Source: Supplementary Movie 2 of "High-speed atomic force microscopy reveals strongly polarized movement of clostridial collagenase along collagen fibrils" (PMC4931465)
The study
The authors use high-speed atomic force microscopy (HS-AFM) to film collagen structure and single collagenase molecules together. Rat tail type I collagen is assembled on mica into microribbons, thin sheets (about 3 nm thick) of aligned fibrils with periodic D-bands. The enzyme is recombinant ColG, a zinc-dependent collagenase from Clostridium histolyticum. There are no cells.

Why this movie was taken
It is the wide-field view of a microribbon with active ColG (6 µg/mL), without the zinc chelator o-phenanthroline, in buffer at room temperature. It is a single panel with no fluorescent marker: colour shows height (Z-scale 5 nm), brighter being taller. ColG molecules appear as small particles; the collagen is the banded sheet and the dark background is lower surface. Scan area 1000 × 1000 nm, 10 s per frame; the printed clock runs from 0 to 920 s. It is not stated whether 0 s is the moment of enzyme addition. Scale bar 200 nm.

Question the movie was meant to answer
What happens to the collagen microribbon over time in the presence of ColG, and where are the enzyme molecules found on it?

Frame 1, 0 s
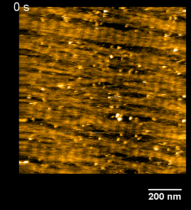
Type I collagen is assembled here into a microribbon: triple-helical molecules pack side by side with a regular stagger into fibrils one thin sheet deep, and that stagger gives the faint D-bands running across the fibril axis. The tight triple helix resists most proteases. ColG is known from other work to cut it at many sites, using a catalytic zinc in its collagenase module, while separate collagen-binding domains help hold it on the substrate. The experiment asks whether active ColG takes this sheet apart, and whether it works from the flat surface or from exposed edges.

At clock 0 s the sheet is still largely continuous, with its fibrils aligned and banding visible in the broader intact stretches. Narrow, deep slits already separate neighbouring fibrils along their length. They could be packing gaps left by assembly or early digestion, since the time of enzyme addition is unknown. Dozens of small tall particles, most of them probably ColG, are already bound. Many sit in or beside the slits, where molecule sides and ends should be more accessible, but others lie on the intact surface. The largest bright ones may be enzyme clusters or loose collagen. One frame cannot show whether any particle is cutting.

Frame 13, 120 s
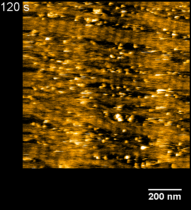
ColG is loading onto the microribbon faster than it leaves. Over these two minutes the small tall particles roughly double, gathering along slit margins and in the central stretch, though many also lie on the sheet surface. Most cannot be followed from one 10 s scan to the next, and some are smeared into short streaks along the scan line, so part of this population is probably loosely held and exchanging or shifting. The large pair in a central slit stays put, more like a stuck aggregate than working enzyme.

The collagen is still mostly in place and D-bands persist in the broad upper fibrils and even across the low-looking centre. That centre is a band crossing every fibril, with raised, hazy patches on both sides, so its broad darkening is mainly an imaging effect and not lost collagen. Some central slits carry more particles and look more ragged, which could be early loosening of molecules at exposed fibril sides, but bound particles and tip disturbance could blur the edges too, so net collagen loss is not yet shown.

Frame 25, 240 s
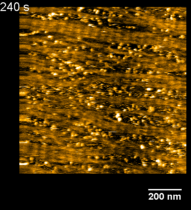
ColG is now concentrating between the fibrils rather than spreading evenly over them. Particles line up in rows along the slits, while the broad fibrils between them stay comparatively clear and keep their D-bands. On the top broad fibril the upper face holds far fewer particles per area than the gaps flanking it. The rows persist although most individual particles shift or are replaced between scans, so the sites hold enzyme better than any one molecule stays put. Exposed fibril sides probably offer loosened helices and chain ends that the packed upper face hides.

Collagen loss is still modest and local. Beside the stationary large pair, particles gather mainly in the far part of the slit; the floor next to the pair is bare at 230 s, and its studding at 240 s rests on one noisy scan. The granular look of a central strip at 240 s belongs to the same scan: at 220 and 230 s it was still distinct slits with particles between banded collagen. This fits enzyme settling at exposed sides, with little measurable erosion since 120 s.

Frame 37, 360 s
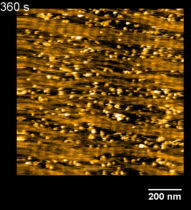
ColG is now opening the microribbon along its fibril sides. Slits that were narrow or broken have deepened and joined into longer gaps, most clearly below the broad banded fibrils in the lower centre and along the central strip, which now has a dark floor with separate particles across much of its length. Because these gaps reappear scan after scan while their particles reshuffle, net collagen loss is now more convincing than at 240 s. The gaps lengthen along the fibril axis, as expected if an engaged enzyme works along a collagen chain: clostridial collagenases are known to trim triplets stepwise toward the N-terminus (PMC13284217).

Beside the stationary large pair the nearest floor stays bare, with particles mainly at the margins and far end. ColG probably binds less well where its collagen has gone and rebinds at the remaining edges, though tip sweeping could also keep it clear. The pair itself has gained neighbours, supporting an aggregate. Broad fibrils still show D-bands, so their packed upper faces resist while their flanks erode; cutting itself remains unresolved.

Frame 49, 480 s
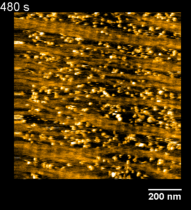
ColG is now using up the narrow fibrils, and gaps that were separate are beginning to merge. This is clearest below the lower broad fibril, where a thin collagen strip between two slits becomes granular and ragged over successive scans, until particles bridge both openings. A narrow strip attacked from both flanks has little protected interior, so the same lateral erosion would break it up sooner. The broad fibrils, including the one beneath the stationary pair, keep their D-bands and overall course.

ColG has also become denser in the far part of the gap beside the pair, while the floor nearest the pair stays mostly bare. These particles probably occupy residual collagen or eroding edges, though some may be cut fragments or enzyme on mica. The change is gradual, as expected if many molecules each remove a little collagen, but individual cuts remain unresolved.

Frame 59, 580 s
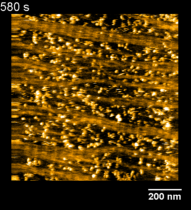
ColG is now turning the narrow collagen between the broad fibrils into particle-filled lanes, leaving those fibrils as separate ribbons. The gap between the two lower broad fibrils carries chains and clusters of particles along much of its length, with only fragments of strip left. Above the fibril beneath the stationary pair, the opening has spread lengthwise, and particles now line that fibril's flank, suggesting that erosion follows the exposed side. The gaps persist while particles rearrange between scans, a gradual loss consistent with many small cuts.

The pair briefly joined a short chain of particles, then returned to a compact pair, so bound neighbours come and go while the aggregate stays. In the lowest gap, a stretch of bare floor was refilled within 20 s, so a clear floor need not mean that enzyme no longer binds there. The broad fibrils keep their D-bands, though the lower one looks thinner where gaps flank it on both sides, probably from lateral erosion.

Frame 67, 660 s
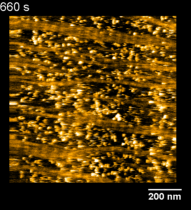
ColG is now extending its lateral attack along the fibril beneath the stationary pair, into stretches that were still striped collagen at 580 s. On the far side from the pair, the collagen flanking this fibril gives way over successive scans to dark floor with scattered particles, leaving the fibril there as a thin strip between two gaps. The slit below the lower broad fibril also opens further and holds more particles. Slow narrowing from both sides fits repeated cutting at exposed flanks, although no single cut is resolved.

Particles abruptly crowd the middle of this same fibril by 650 s and still lie across it at 660 s, blurring its edges. Loosened collagen may be offering ColG new sites, but the raised, streaky patches suggest an imaging disturbance contributes, so I would not yet call this surface attack. The top broad fibril keeps its D-bands and course, and the pair remains in place, so width and packing still seem to protect collagen.

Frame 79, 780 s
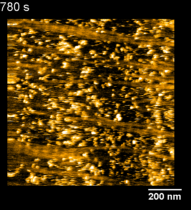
ColG is now reducing the lower broad fibril's particle-flanked middle to slender strands, while its banded scan-start part survives as a broader stump. Over successive scans dark, particle-filled openings appear within this middle stretch, so that by about 760 s two thin strands, the upper one arched, run where one ribbon lay. Loss inside the ribbon suggests ColG can work along lines between packed molecules as well as on outer flanks. At 780 s these strands dim against dark floor with scattered particles, but the whole scan is dim and crowded there, so they are not yet shown to be cut through. The narrow fibril midway between the top broad fibril and the stationary pair fades in the same scan, after being traceable at 760 to 770 s, so that too may be masking.

The crowding on the pair's fibril at 660 s thinned within 20 to 40 s, exposing smooth collagen again, so it was not lasting surface attack. That fibril is fragmented at its scan-start end, yet beside the pair it remains about 60 nm wide. The top broad fibril also keeps its width and bands over these two minutes, so packed ribbons still hold while the already thinned one gives way.

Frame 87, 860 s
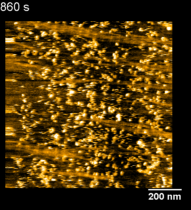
ColG is now wearing down what is left of the thinned ribbons, though unevenly. In the lower broad fibril's middle, a thin strand could be followed again at 790 to 800 s, so it had not been cut through at 780 s; from about 820 s only fragments show among shifting particles. Its stump is slimmer, down from roughly 75 to 50 nm in the banded part, while its end stays uncertain beneath particles. The pair's fibril has lost smooth strip at its fragmented end, where particles gather. Broken ends probably expose loosened chains as flanks do, adding a second front, but bound particles hide the tip and its apparent position wavers between scans.

The pair's fibril also opens lengthwise: at about 800 to 820 s a dark slit parts it into two parallel strands just past the pair, and it is less distinct afterwards. A slit along the axis would fit ColG removing a line of molecules, although strands may have shifted together again. The top broad fibril changes little, and the stump still shows banding at 850 s, so packed cores resist. The smooth, sparsely occupied area at the scan-start edge shows no D-bands and uneven scan lines, so it could be thin residual collagen or substrate and is not evidence of regrowth.

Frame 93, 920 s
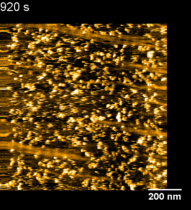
ColG has now taken apart much of the sheet's thinner collagen, leaving a few packed ribbons amid particle-filled gaps. The clearest late loss is at the scan-start end of the pair's fibril: smooth strip gives way to shifting particles over roughly 100 nm since about 840 s, until little remains on that side of the pair. The last thin strand in the middle of the lower broad fibril reappears at 880 to 890 s but can no longer be followed at 910 to 920 s, and the narrow fibril below the stump fades into a faint, interrupted trace. Particles and scan-to-scan flicker mean some of each may only be hidden.

The lower stump keeps its D-bands, a largely particle-free upper face and nearly the same end position, so one fibril end retreats while another holds. The top broad fibril also persists. Particles now cover most of the smooth area near the scan-start edge.

Overall, collagen loss follows flanks, gaps and lengthwise slits, with width and packing delaying it. That fits many zinc-dependent cutting events, but attributing the loss to catalysis needs comparison with chelated enzyme, because tip disturbance could contribute.

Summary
Type I collagen packs side by side into a thin sheet, and the stagger between molecules gives its D-bands. ColG, a zinc collagenase, probably reaches helices most easily where this packing is interrupted. At 0 s the sheet was largely continuous but already had narrow slits and scattered particles, probably mostly ColG. By 240 s more than twice as many particles lined the slits, while broad fibrils stayed comparatively clear and banded. From 360 to 580 s the slits deepened, lengthened and merged as narrow collagen between them became granular and disappeared, leaving separate ribbons in particle-filled gaps. From about 660 to 780 s the lower broad fibril's middle split into slender strands, which reappeared up to 890 s and could no longer be followed at the end. The pair's fibril opened a lengthwise slit and lost about 100 nm from one end. At 920 s a partly narrowed top ribbon, a banded lower stump and some thin strips remained. Low area rose from about 20% to 37% of the sheet. Gaps persisted while particles rearranged, suggesting that exchanging enzymes each remove a little collagen. Single runs are too fast for 10 s scans: in the paper's faster movie, one ColG travels about 55 nm along a fibril in 9 s, leaving a trench behind it.

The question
With ColG present, the microribbon loses collagen progressively, mainly along slits and fibril flanks, and splits into ribbons that partly narrow, split lengthwise and fragment. Particles concentrate in gaps and along exposed sides and are sparser on the upper faces of broad fibrils, a contrast that weakens late. The movie clearly shows structural loss: compare 0, 580 and 920 s. It shows particle location fairly clearly at 240 and 580 s, although crowding later hides edges. It only partly answers how ColG acts: height cannot distinguish enzyme from fragments or enzyme on mica, and no cut is resolved. Movement of a clostridial collagenase toward the collagen N-terminus is known to be coupled to catalysis (PMC13284217), but the chelated companion movie lasts only about a minute, too short to exclude tip disturbance as a contributor here.

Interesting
1. Particles remain abundant where banded collagen has gone (780 and 920 s). ColG may stay on residual collagen or mica, or some particles may be fragments. The persistence is clear, the identity uncertain. Labelled ColG and bare mica with enzyme would help.

2. Particles increase about fivefold, yet after 240 s the low area grows at a nearly steady pace. If each bound particle removed collagen equally, loss should accelerate. Perhaps only a fraction is engaged, or the easy sites run out as packed ribbons remain; particles covering the floor could also hide some loss. I am moderately confident in the steady pace. Tracking engaged molecules, and washing out free enzyme midway, would separate these.

3. Two fibril ends behave differently: from about 840 s the pair's fibril retreats roughly 100 nm, while the lower stump's end, facing the opposite way, barely moves. If neighbouring fibrils share polarity, an enzyme that works from C- to N-terminus might erode only one kind of end. Packing or crosslinking could explain it too, and polarity is not shown here. This is tentative, from two ends. Marking polarity and tracking many ends, with unscanned areas as controls, would test it.

